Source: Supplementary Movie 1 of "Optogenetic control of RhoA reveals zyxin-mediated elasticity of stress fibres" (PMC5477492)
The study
The authors use light to switch on RhoA, a regulator of contractility, in chosen regions of cultured fibroblasts, and study actin, myosin, traction forces and stress fibre mechanics.

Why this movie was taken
It is part of the basic description of the optogenetic tool. A living NIH 3T3 mouse fibroblast on a glass coverslip expresses mCherry-prGEF (shown in grey), a cytosolic fusion of tandem PDZ domains with the DH domain of LARG, a RhoA-specific activator. The cell also carries a membrane anchor, Stargazin-GFP-LOVpep, designed to expose a binding site for prGEF under blue light. Brightness reports where prGEF is. A micromirror device aims 405 nm light at one region, pulsed before each image during the activation period; the caption says a white box marks this region. Single panel, confocal microscope. 47 frames, about 19 s apart judging from the clock (min:sec), 00:00 to 14:44. When the light goes on and off is not stated for this movie. Scale bar 15 µm.

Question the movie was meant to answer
How is prGEF distributed in the cell over time, inside and outside the illuminated region?

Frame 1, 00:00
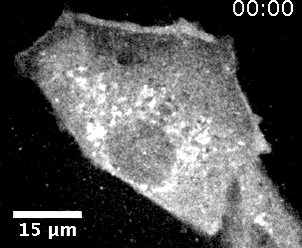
This fibroblast carries a two-part switch for RhoA. Stargazin-GFP-LOVpep sits in the membrane with its PDZ-binding peptide caged against the LOV domain. Blue or near-UV light undocks the LOV helix and exposes the peptide, so the PDZ domains of prGEF can bind. This brings the LARG DH domain to the membrane, where it can load RhoA with GTP; in fibroblasts, active RhoA drives actomyosin contraction through ROCK and formins. LOV domains re-cage in the dark, so recruitment should be reversible. The experiment asks whether light on one region gathers prGEF there, and whether the rest of the cell loses some from a shared, diffusing pool.

The switch appears to be at rest: no illumination box is shown, and mCherry-prGEF fills the cytoplasm diffusely with no discrete recruited patch. The oval nucleus is somewhat dimmer than the surrounding cytoplasm, and the broad lamella behind the front edge is dim, probably because it is thin and holds little cytosol. The brighter rim along that edge could be a thicker, ruffled margin or some dark-state binding to the anchor. Bright clusters around the nucleus are probably prGEF on internal membranes carrying the anchor, or mCherry accumulated in lysosomes; this channel alone cannot distinguish them.

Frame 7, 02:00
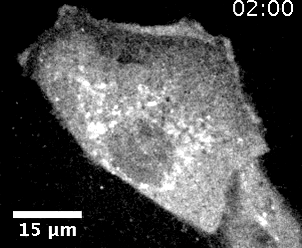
The RhoA switch still appears to be off: no illumination box is shown, and prGEF gathers in no discrete patch, so these two minutes serve as a baseline. The cell is remodelling its margin meanwhile. A bright strip of prGEF forms at the corner where the front meets the neighbouring side edge, builds over the first minute and then persists, while the rim along the opposite half of the front fades and the corner there rounds out into a small lobe.

This turnover within tens of seconds fits Rac- and Arp2/3-driven ruffling, as known in fibroblasts, and favours the rim being thick or folded margin. Dark-state binding could still contribute, because folds also pack in more anchor. The lamella behind the new strip dims slightly, perhaps by thinning.

The perinuclear clusters change arrangement but stay around the nucleus, as motile endosomes, lysosomes or Golgi-derived membranes would. Any light-driven recruitment must therefore be judged against an edge signal that already fluctuates.

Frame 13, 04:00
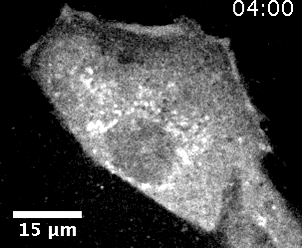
The switch still gives no sign of being on: no box is shown, and prGEF stays diffuse in the cytoplasm, with the lamella dim and no new patch. The baseline therefore now covers four minutes.

The fibroblast keeps reworking its edge. The front rim stays bright along its middle but dims at the small lobe toward the side strip described earlier, and that strip thins to a fine line along the side margin. The rim is fading where folds flatten, which fits ruffle turnover better than stable anchor binding. Farther back along the same side, the margin pulls in over the last minute or so, leaving a scalloped notch beside small projecting tips. Such tips are probably held by adhesions while the membrane between them retracts under basal actomyosin tension, so local retraction alone cannot be read as light-driven RhoA activity.

The perinuclear clusters keep rearranging without dispersing, as expected of motile organelles.

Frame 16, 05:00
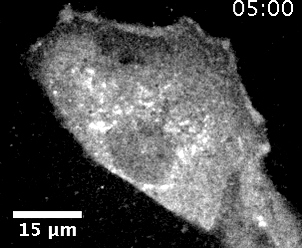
The RhoA switch still looks off after five minutes: no box has appeared, and prGEF remains a diffuse cytosolic pool with no new patch.

The fibroblast keeps shifting where its margin is thick or folded. The front rim thins and dims along its middle, while on the side margin the bright line weakens near the front corner and a broader bright band builds farther back, just ahead of the scalloped notch. This band grows over successive frames, so a ruffle may be travelling rearward along the edge, or one fold may be flattening as another forms. The small gap between the projecting tips has partly closed and the rear tip has become a rounded, brighter knob, while the deeper indentation behind it remains. Local protrusion thus partly offsets the earlier retraction, as expected of an edge where Rac-driven protrusion and basal contractility compete.

The perinuclear clusters again only rearrange, with no net loss of prGEF from the cytosol evident.

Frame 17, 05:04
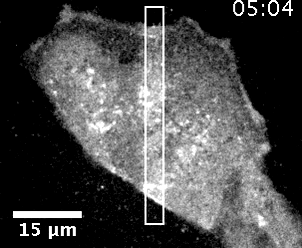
The switch is now on: within one frame of the illumination box appearing, about 4 s by the clock, prGEF gathers in a strip crossing the whole fibroblast. Light has probably uncaged the LOVpep anchors there, and they capture prGEF as it diffuses past. The strip brightens even in the thin, formerly dim lamella and across the nucleus, which fits binding to plasma membrane above or below it rather than entry into the nucleus. Its edges stay fairly sharp, as expected if the anchor spreads much more slowly than cytosolic prGEF.

The cytoplasm on both sides dims, as does the front rim flanking the strip. This supports redistribution from a shared pool, since light bleed-through or new synthesis would not deplete the surroundings; a little bleaching could add to the loss. Perinuclear clusters remain, some bright at the strip's border.

The cell outline barely changes, so recruitment precedes any visible contraction; RhoA activity itself is not reported here.

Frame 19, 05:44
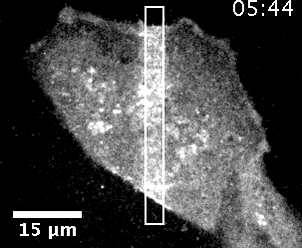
The illuminated membrane keeps capturing prGEF, but nearly all of the gain comes within the first 20 s and the strip then changes little. This suggests that binding to uncaged LOVpep is nearing balance with dark re-caging and unbinding, or that free prGEF is becoming limiting. The cytoplasm of the cell body dims further on both sides, by about 16% since the light came on and even far from the strip, as expected if a mobile cytosolic pool drains toward the anchors. The tail-like region beyond the dim cleft at the rear loses only about 2%, although cytoplasm farther from the light empties clearly. Its prGEF therefore seems hardly connected to the body's pool; it is perhaps a neighbouring cell.

The gain is largest over the thin front lamella, somewhat smaller over the nucleus and smallest through the perinuclear zone, where more cell interior lies in the section and display saturation hides part of the rise. A faint halo now extends just outside the box, mainly on one side. Lit anchors may be diffusing out before they re-cage, although scattered light could also uncage neighbours.

The perinuclear clusters persist, so their prGEF exchanges slowly or is not free. The side-margin ruffle fades, but the fibroblast keeps its overall outline, with no clear contraction after 40 s.

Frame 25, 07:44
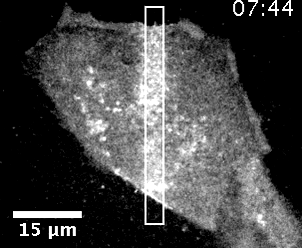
The recruited prGEF has settled into a steady state: for two minutes the strip stays about equally bright, and the cytoplasm beside it dims only a few percent, no more than the undrained tail region, as bleaching would do. This favours the earlier idea of balance, with each light pulse uncaging LOVpep anchors about as fast as others re-cage, while prGEF probably keeps exchanging with the cytosol.

The halo stays narrow instead of spreading across the fibroblast. Enrichment drops to about a third of the strip's level roughly 3 µm outside the box on one side, but within about 1 µm on the other. Slow membrane diffusion cut short by dark re-caging would keep it narrow but symmetric. The same lopsidedness runs along the strip through lamella, perinuclear zone and nucleus, so an uneven or slightly offset light pattern explains it better than anchor-rich membranes at one place.

Outside the strip, the side margin forms bright bands again and the fold near its front corner is reshaped, so ruffling continues despite the depleted cytosol. The front edge inside the box shows only tiny spikes and no retraction. Any RhoA-driven tension has therefore not visibly changed the lit edge, perhaps because adhesions resist it.

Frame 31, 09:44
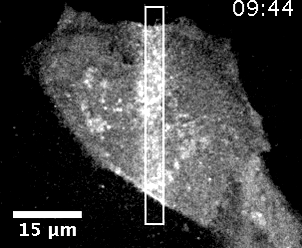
The recruited prGEF holds its plateau for two more minutes, now almost five since the light came on. LOVpep anchors thus still seem to be re-lit as fast as they re-cage, with no visible exhaustion of the switch. The halo stays narrow and lopsided along the whole strip, in the lamella and over the nucleus as well as beside the perinuclear membranes, which again points to the light pattern more than to a local excess of anchor. The perinuclear clusters outside the box stand out from the cytoplasm as much as they did before the light, so they hold their prGEF while the free pool around them is drained.

The small dim patch in the front lamella, present since the start of the movie, now shows a straighter, sharper rear boundary. It is no darker relative to nearby cytoplasm than at baseline, so it is probably a standing thin area or an organelle that excludes cytosol, not a response to RhoA.

The front margin bulges slightly next to the box while its rim farther along that flank fades. The opposite front fold and side-margin bands flatten and dim, consistent with ongoing ruffle turnover. The fibroblast shows no retraction at the lit front edge. Its rear margin creeps inward by roughly 0.1–0.2 µm per minute, but it was already doing so before the light and moves no faster inside the box, so RhoA need not be the cause.

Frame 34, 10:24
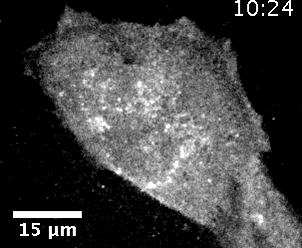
The switch is turning off: the illumination box disappears and the fibroblast releases its recruited prGEF. One second after the last boxed frame the strip is still bright across the whole cell. It is clearly weaker and softer-edged after about 20 s, and by 40 s about a third of the extra signal remains over the lamella and nucleus, a half-time near 30 s. LOVpep is probably re-caging its peptide, so prGEF that unbinds is not recaptured; a reversion half-life of about 50 s is reported for LOVpep–PDZ pairs in the dark (PMC7811173). Loss is thus slower than the initial capture, which was already strong within seconds.

The cytoplasm on both sides brightens as the strip fades, while the tail region beyond the cleft does not. This supports return to a pool shared within the cell body and shows that bleaching alone cannot explain the earlier dimming.

Bright perinuclear grains remain where the strip crossed them, as expected of the organelles that lay there before the light. The small dim patch in the lamella also persists, and the cell outline shows no clear relaxation.

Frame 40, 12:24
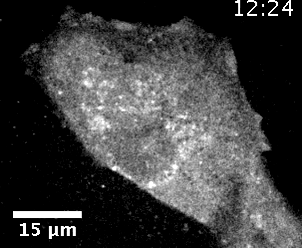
The fibroblast completes its return to a diffuse prGEF pool. The remaining trace of the strip fades from the front lamella and from over the nucleus mostly within the first 20–40 s, and nothing reappears afterwards. Re-caged LOVpep therefore seems to leave little recruited prGEF behind, and recovery is nearly complete about a minute after the light went off. The thin lamella is dim again and the nucleus again stands out as a darker oval.

The perinuclear clusters persist and rearrange, as they did before the light, so most of their prGEF is probably held independently of the light switch.

The margin keeps remodelling. Small thickened patches, probably ruffles, build at the front edge and near the front corner of the side margin from about 11:04. Farther back, the edge between two projecting tips thins and draws in late in the interval. RhoA–Rac crosstalk after the light could contribute, but similar changes occurred at baseline, so they need not be aftereffects.

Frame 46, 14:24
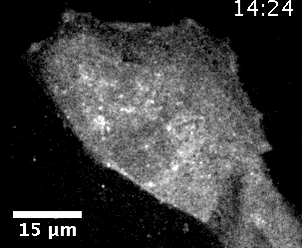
The switch stays off and the fibroblast holds its diffuse prGEF pool: more than four minutes after the light ended, no strip reappears in the lamella or over the nucleus. The previously lit membrane shows no lasting capture, so recruitment here was reversible at this resolution. RhoA activity could still have outlasted it, since this channel reports only where the activator is.

The margin keeps remodelling on its own. At the front edge, the short thickened patch lengthens over the two minutes into a thin band, probably a ruffle spreading sideways along the edge, while the patch near the front corner of the side margin fades. Farther back, the edge between the two projecting tips fills out again, reversing its earlier indrawing, so that retraction was local and temporary. The rear margin, by contrast, continues its slow inward creep and now lies about 2 µm inside its starting position; its pace is similar with the light on or off, which suggests ordinary migration or tail retraction rather than a light response.

The dim lamellar patch persists with its sharp rear boundary; having been there before the light, it is independent of recruitment. The perinuclear clusters keep rearranging and look somewhat fainter. The cytosol and the tail region lose about 5% over the same interval, so bleaching can account for much of this.

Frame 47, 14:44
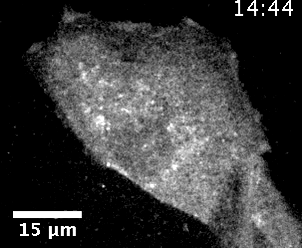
The fibroblast ends the movie with its RhoA switch at rest: prGEF is still a diffuse cytosolic pool, and the formerly lit strip cannot be told from its surroundings in the lamella or over the nucleus. Little else changes in these last 20 s. The thickened band at the front edge becomes broader and less crisp, perhaps as a ruffle flattens, while the dim lamellar patch loses some contrast; one frame cannot separate this from noise or a small focus shift. Individual perinuclear structures shift and change shape but keep their neighbourhood, as slowly moving organelles would.

Across the whole movie, light concentrated prGEF locally within seconds, drained the rest of the cell body but not the tail region beyond the cleft, held a plateau for nearly five minutes and then let go within about a minute. The cell kept its overall shape apart from ruffling and a slow inward creep of its rear margin that began before the light, so contractility must be judged by other readouts, such as traction or myosin.

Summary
Light controls where this fibroblast holds its RhoA activator. Illumination uncages the LOVpep peptide on the membrane anchor, which captures prGEF through its PDZ domains. Anchors re-cage in the dark, so continued recruitment needs repeated pulses. During the five-minute baseline (00:00–05:00), prGEF stayed mostly diffuse while the margin ruffled and locally retracted. By 05:04, within about 4 s, prGEF gathered in a strip across the cell and the surrounding cytoplasm dimmed. Nearly all of the gain came within 20 s. A plateau then held until about 09:44, probably because uncaging and capture balanced re-caging and release. Once the box disappeared, the strip faded with a half-time near 30 s. About a third of the extra signal remained at 10:24, and almost none at 10:44, when the cytoplasm had largely recovered. prGEF stayed diffuse to 14:44. The fibroblast kept its overall shape, with ongoing edge remodelling and a slow inward creep of its rear margin, about 2 µm over the movie, that began before the light. RhoA activity and tension were not reported.

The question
Inside the lit region, prGEF rises within seconds (05:00 to 05:04), holds a plateau (05:24–09:44) and returns almost to its surroundings about a minute after the light ends (10:44). Outside, the cell body's cytosol loses about 16% of its signal in the first 44 s and regains most of it afterwards, which fits redistribution from a shared pool; the tail region beyond the cleft dims only slowly, as by bleaching. Enrichment stays confined to the box plus a narrow, lopsided halo, falling to a third of the strip's level about 3 µm outside it on one side and about 1 µm on the other. The movie answers the question clearly for this cell. Absolute amounts would need correction for bleaching and for display saturation in the strip. Whether the strip is plasma membrane is inferred.

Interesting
1. Perinuclear clusters outside the box keep their excess over the surrounding cytoplasm while that cytoplasm drains. Their apparent weakening under light is mostly loss of the cytosol seen with them. Most of their prGEF therefore seems fixed over minutes, on internal membranes or as mCherry in lysosomes. Confidence is moderate, as organelles move and the brightest pixels saturate. Imaging the anchor's GFP with organelle markers, plus FRAP in the dark, would test this.

2. The tail region shows neither the drop when the light comes on nor the recovery when it goes off, although more distant cytoplasm shows both. It is probably a neighbouring cell, or joined to the body only by a very narrow connection. Confidence is high that its pool is separate on this time scale, low on why. Membrane labelling and photobleaching one side while watching the other would separate these.

3. Nearly five minutes of recruitment brought no retraction of the lit front edge, and the rear margin crept no faster inside the box. Adhesions may resist the added tension, or RhoA activation may be weak or opposed by GAPs. In another movie of this study, a fibroblast gathers myosin in the lit band within minutes while largely keeping its outline, which favours resisted tension over a silent switch, though in a different cell lit for longer. A RhoA activity sensor with myosin imaging and traction measurements, on weaker adhesion and with ROCK inhibition, would help.

